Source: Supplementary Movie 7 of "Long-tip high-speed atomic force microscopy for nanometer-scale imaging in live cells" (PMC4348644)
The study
The authors attach a very long (~3 µm), thin (5–8 nm) amorphous carbon tip to a soft cantilever and use it in tapping mode to film the surface of living mammalian cells and neurons, with and without drugs, ligands or expressed proteins.

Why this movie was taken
It is part of the work on pits in the plasma membrane of COS-7 cells. The living COS-7 cell expresses mEGFP-Rab5(Q79L), a constitutively active mutant of Rab5, a positive regulator of endocytosis; cells expressing mEGFP alone are the comparison and are not shown here. Single panel. The image is surface topography, not fluorescence: the orange scale shows height, by the usual AFM convention brighter for higher and darker for lower. mEGFP only served to find transfected cells. Scan area 6 × 6 µm, one frame every 6 s, clock printed from 0 to 540 s; played at ×60. Scale bar 1 µm. The exact position on the cell is not stated for this movie.

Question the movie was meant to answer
In a cell expressing active Rab5, do pits occur in the membrane surface, and if so where, how often and for how long?

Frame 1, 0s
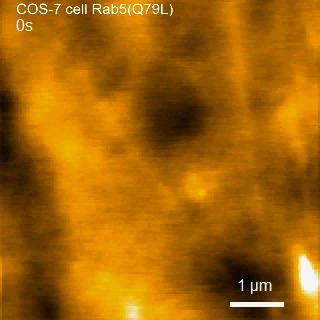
The upper plasma membrane of a living COS-7 cell lies draped over its actin cortex, and the tip is reading the combined relief of membrane, cortex and whatever presses up from below. From other work, such a membrane constantly internalises itself: in COS-7 cells filmed by AFM at 28 °C, clathrin-coated pits are openings 150-400 nm wide that last 40-330 s, 81 s on average, and often close under an actin-driven swelling, while caveolae are narrower, 80-120 nm, and stay open for over 400 s (PMC5953504). Actin-driven ruffles and cups can take in larger patches. Rab5 acts mainly at the next step, when its GTP-bound form recruits effectors that tether and fuse early endosomes, and it also promotes uptake. The Q79L mutant hydrolyses GTP poorly, so it stays active and typically produces swollen endosomes. Imaging every 6 s asks whether this drive appears at the surface as pits, and how long each stays open.

At the start the cortex is uneven but the membrane appears continuous. A broad raised band and a thin, straight ridge probably reflect cortical actin bundles. The hollow about 1 µm wide, and another near the tall, steep protrusion, have gradual slopes, so they look more like sags between supports than endocytic openings. A low mound could cover an organelle, perhaps an enlarged endosome, but topography cannot identify it. No small, sharp-edged pit is evident yet.

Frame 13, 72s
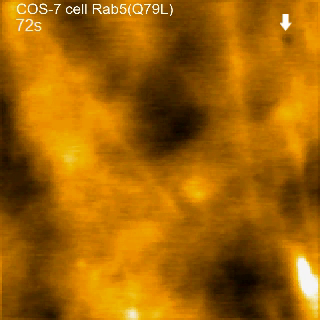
The cell is now opening small pits in its plasma membrane, the first direct sign of possible endocytosis here. A sharp-edged pit, roughly 200 nm wide, is open at 72 s between cortical ridges. It lies almost where one was present at 12 s and absent from 24 to 48 s, before a faint depression returned at 60 s. This suggests a site used twice, perhaps an endocytic hotspot held by the cortex.

Other marked pits appear beside the broad raised band (12 and 24 s), next to the low mound (24 s) and on the band itself (36 s). The last two are each seen only once in views 12 s apart, so their openings probably lasted under 24 s. Their size fits clathrin-coated pits, but topography cannot show a coat, or tell scission from flattening or capping.

The micrometre-wide hollows persist and only change outline, supporting cortical sagging. Without the mEGFP control, this activity cannot be credited to Rab5(Q79L).

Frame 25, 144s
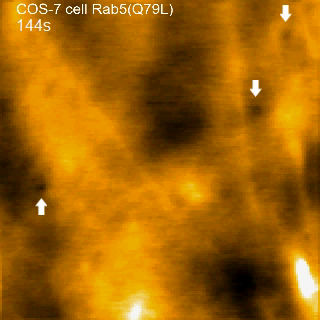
The cell keeps opening pits, and their differing lifetimes suggest more than one fate. Beside the thin ridge, a shallow dip already present at 72 s deepens into a pit by 78-84 s. It stays open to 144 s, so it has lasted at least 60 s. That fits a slowly maturing or stalled clathrin-coated pit, but a small gap in the cortex could also hold the membrane down.

Most others are brief. A pit on the broad band opens from 84 to 96 s, about 100 nm from the one that closed there after 42 s. One low on the band is open only at 84 and 90 s, and one beside the low mound only at 108 s. Five are open together at 90 s, against one from 114 to 132 s, so openings come in bursts. The long-lived pit stays visible through the lull, so the tip could still resolve pits and the lull is probably real.

The pit between the cortical ridges returns from 138 s, strengthening the hotspot idea, and one at the band's outer edge, last open at 90-96 s, reopens with it. Probably local cortex or retained coat proteins favour these sites, though repeated closure and reopening of one unsevered pit remains possible.

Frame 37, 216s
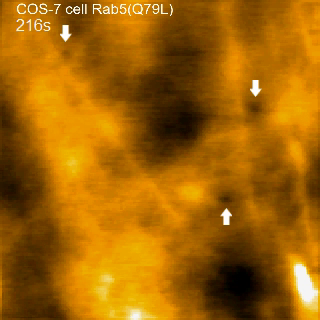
The cell keeps opening pits at a few favoured membrane sites. Beside the low mound, where pits opened earlier, a faint dip at 150-156 s sharpens by 168 s, is gone by 174-180 s, and a pit over 200 nm wide reopens within roughly 100 nm of it at 216 s. The pit between the cortical ridges closes after 150 s and returns at 198-204 s. On the band, a pit opens at 150 s and again at 192 s, both within about 120 nm of the two earlier ones. In COS-7 cells, clathrin-coated pits have been seen to reopen 10-70 s after closing and within 13-113 nm (PMC5953504), so these sites fit such reopening, whether by a new pit at a hotspot or by one unsevered pit.

The pit beside the thin ridge persists throughout, now for at least 132 s. That is still within the 40-330 s reported for clathrin-coated pits in these cells, so a slow pit, a stalled pit and a cortical gap all remain possible. A shallower one at the band's upper edge lasts from 150 to 216 s.

Openings remain irregular in number, with six at 150 s and two at 180 s. The thin oblique ridge near the low mound, present since the start, stands out more sharply, probably as its cortical actin bundle rises or thickens.

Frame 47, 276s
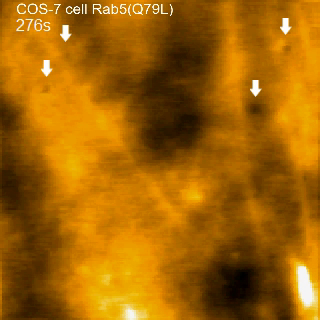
The cell starts another burst of pit opening while two older pits stay open, so short- and long-lived pits now coexist. The pit by the low mound has closed by 228 s, and one on the lower part of the band appears only at 228 s and is gone by 234 s; another opens briefly at the same place at 270 s. From 252 to 264 s a pit marks the band's outer edge. Two more, on the band and near the ridge on the opposite side, are faint at 264 s and clearer at 276 s, about 150-200 nm wide. The band pit again lies within about 120 nm of its predecessors. The size fits clathrin-coated pits, though scission is not resolved.

By 276 s a small knob of membrane has risen right beside the pit near the far ridge, while the pit is still open. This looks like the start of capping, in which local actin swells the membrane next to a pit; the actin itself is not seen.

The pit beside the thin ridge has now lasted at least 192 s, longer than most clathrin-coated pits. The band's upper-edge pit has lasted about 126 s and is barely visible, perhaps flattening or closing.

Between 264 and 276 s a narrow swelling farther along the far ridge becomes a broad rise. Cortical actin or an organelle probably pushes the membrane up there.

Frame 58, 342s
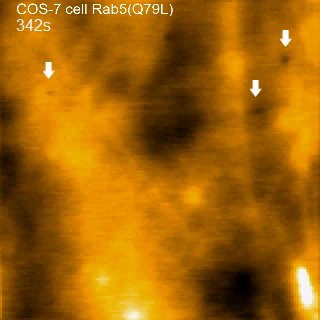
The cell now closes one pit under a swelling and takes another through a short opening cycle. The knob that rose beside the pit near the far ridge at 276 s covers the pit's site by 282 s, stands highest at 288-294 s, and sinks back by 312-324 s. It is roughly 300 nm wide. That resembles the capping seen at clathrin-coated pits in COS-7 cells, where an actin-dependent swelling about 380 nm wide covers the pit within 30 s (PMC5953504). It is the strongest sign here of a pit closing by an active process, although neither actin nor scission is seen.

Near the low mound, a pit barely detectable at 300 s darkens at 312 s, is sharp from 318 to 324 s, about 170-190 nm wide, and is gone by 330 s without a clear swelling. Gradual deepening and then abrupt loss fits a closing pit, but abortive flattening would look similar.

By 324-330 s pits return within about 100 nm of the earlier one on the band, about 200 nm from the capped one, and low on the band where pits opened at 228 and 270 s. They follow the last openings there by about a minute.

The band's upper-edge pit is gone by 300 s, after at least 144 s. The pit beside the thin ridge persists, now for about 258 s, with little change in depth. The oblique ridge weakens between 312 and 342 s but does not vanish. The rise along the far ridge persists.

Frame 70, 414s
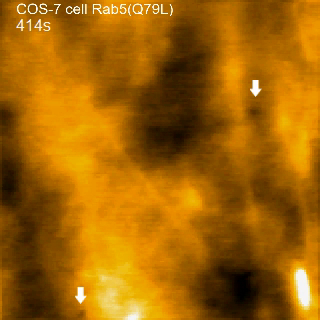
The cell passes through a quiet spell and then a new burst of pit opening, so pitting looks episodic. After the band and far-ridge pits seen at 342 s are gone by 348 s, only the pit beside the thin ridge is open until 378 s; four are open at 390 s. The one near the far ridge is faint at 390 s, sharp at 402 s and gone by 408 s, about 200 nm from its predecessor and again about a minute after it. The pit beside the thin ridge stays resolved through the lull, so a loss of detection is unlikely to explain it. That pit has now lasted about 330 s with only slight changes in depth, which reaches the upper limit known for clathrin-coated pits in COS-7 cells, so a stalled pit or a cortical gap becomes more likely.

Low on the band, a pit at 384-390 s, in the same place as the one at 330-336 s, lies inside a C-shaped rim of raised membrane. It fades at 396 s, and raised membrane fills the place by 402-408 s and broadens to 414 s. This could be another pit covered by an actin-driven swelling, although the rise is larger than the knob seen earlier, and an organelle pushing upward would look similar. A short-lived pit opens at the band's lower edge at 414 s.

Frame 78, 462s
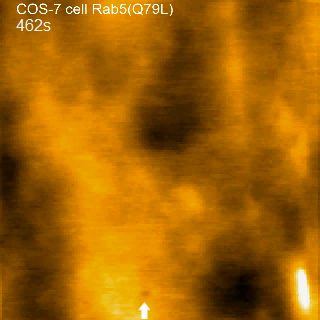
The cell finally loses its longest-lived pit while new, brief ones open elsewhere. The pit beside the thin ridge, still distinct at 414 s, weakens at 420 s and has merged with the surrounding relief by 426-438 s, after about 350 s. The fade takes 12-24 s, close to the 20-50 s closing phase reported for clathrin-coated pits in COS-7 cells (PMC5953504), so its speed does not tell closure from a stalled pit flattening or a cortical gap refilling. Its long life still sets it apart from the others here.

A pit near the upper end of the same ridge is open from 432 to 444 s and gone by 450 s, shorter than those clathrin-coated pits usually last. The pit at the band's lower edge is gone by 426 s, and another beyond the far ridge is open at 450-456 s. On the lower band, a pit faint at 456 s is clear at 462 s, about 150-175 nm wide, roughly 550 nm from the place where pits recurred earlier.

The raised patch on the lower band, high until about 438 s, subsides by 456 s, probably as cortical actin relaxes or an organelle moves away. Whether this helps the nearby pit open is a guess.

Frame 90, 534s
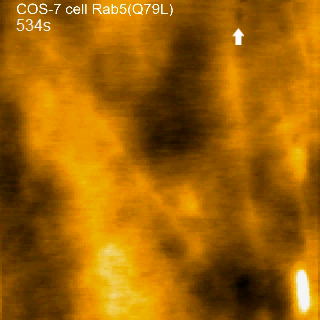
The cell moves from sparse pitting into another longer burst while its cortex reorganises. The lower-band pit is gone by 468 s. One near the far ridge, in the zone that has opened repeatedly, is open from 474 to 504 s. Two or three pits are open from 492 to 528 s, on the band, at its lower edge and along the far margin, but only one at 534 s. None of these lasts longer than about 36 s, so they suit clathrin-coated pits in size but are shorter than most followed in COS-7 cells; fast closing, early abortion or brief cortical gaps could all give this. The pit open at 534 s, present since 522 s, lies about 250 nm from where one opened at the thin ridge's upper end at 432-444 s, again suggesting a favoured zone.

The oblique ridge, weak at 456 s, stands out more by 516-534 s, and a hollow about 400 nm wide deepens beside its lower end. Probably actin bundles tighten or rise while the membrane sags between them; stronger tapping could also exaggerate this relief. The raised patch on the lower band rises again from 474 s, sinks by 510-516 s and spreads once more from 522 s. Such repeated rise and fall within tens of seconds suits actin assembly and disassembly, though an organelle moving below remains possible.

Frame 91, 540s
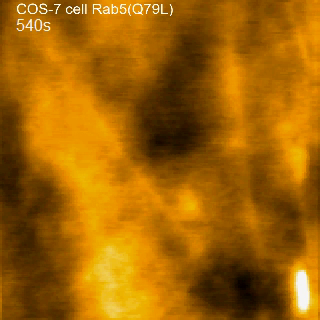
The cell closes its last open pit within one 6 s interval. The small opening beside the upper end of the thin ridge, present at 534 s, is no longer evident at 540 s, while the ridge and the tall protrusion stay in place, so drift does not explain the loss. It had been open since 522 s, so it lasted about 18 s, typical of the brief pits here. An abrupt loss fits scission or actin-assisted capping of a small endocytic pit, but an abortive pit flattening out would look the same.

The cortex otherwise holds its shape: the ridges, sagging hollows and raised lower-band patch persist, with changes no larger than frame-to-frame flicker. Over these nine minutes the cell has thus opened pits in bursts at favoured zones, three of which reopened about once a minute for much of the movie. Most pits stayed open for 6-36 s, one for over two minutes and one for nearly six. Whether active Rab5 raises their number or shortens them needs the mEGFP control.

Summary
The COS-7 plasma membrane rests on an actin cortex whose probable bundles form ridges, with the membrane sagging into broad hollows between them. Within this framework the cell opened small pits, mostly about 130–250 nm wide. None was evident at 0 s, but pits were present by 6 s, and 41 were marked in nine minutes. They came in bursts: six were open at 150 s, two at 180 s, only one from 348 to 378 s, four at 390 s and none at 540 s. Most lasted 6–36 s. One near the low mound deepened from 300 to 324 s and was gone by 330 s. Another, near the far ridge, was covered from 276–282 s by a small swelling that later sank, as expected for capping. One beside the thin ridge stayed open from about 78 to 426 s, more like a stalled pit or cortical gap. Meanwhile an oblique ridge weakened and strengthened without vanishing, and part of the band repeatedly rose and subsided, suggesting cortical remodelling.

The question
Pits do occur in a cell expressing active Rab5. They open on and beside the broad band, along the thin ridge, near the low mound and beside the far ridge; 144, 342 and 462 s show examples. Usually none to six are open at once. Apart from two long-lived pits (at least 144 s and about 350 s), the median life is 18 s and the mean about 18 s, from the study's own marks, which the relief confirms for most; very faint or brief pits may be missed. In the study's film of one untreated COS-7 cell, 34 marked pits in about 10.6 min average about 30 s, with a median of 27 s. The study's supplement reports a mean of 14.4 s with Rab5(Q79L) and 31.5 s with mEGFP, over 100 pits from three cells each. The brief pits here agree with faster turnover, but one cell cannot show that Rab5 causes it, and topography does not prove endocytosis.

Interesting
Three separate zones, near the far ridge, on the upper band and on the lower band, each reopened about once a minute: 18 intervals between openings ranged from 42 to 84 s, mean 63 s, far more regular than random gaps would give. The upper-band pits all lay within about 120 nm. This resembles reopening of clathrin-coated pits in COS-7 cells (PMC5953504). I am fairly sure of the recurrence, less of its regularity, since the zones were grouped by eye, and whether the zones keep time with one another is not established. Clathrin, dynamin and actin imaging with AFM, over longer films and in control cells, would test whether coat proteins or cortical actin set the interval.

A swelling roughly 300 nm wide rose beside one pit at 276 s and covered its site by 282 s, and raised membrane filled the place of a lower-band pit by 402–408 s. Actin-driven capping is likely for the first and possible for the second, where a swollen Rab5 endosome pressing from below could look the same. Most other closures showed no clear swelling. Labelled actin and mEGFP-Rab5 fluorescence, and Arp2/3 inhibition, would separate these.

The nearly six-minute pit outlasted the 40–330 s known for clathrin-coated pits in COS-7 cells, yet at 200–250 nm it is wider than caveolae (80–120 nm; PMC5953504). It may be a stalled coated pit or a cortical gap. Its persistence is secure, its identity unknown; tagged clathrin, dynamin and caveolin, and mild actin disruption, could distinguish these.

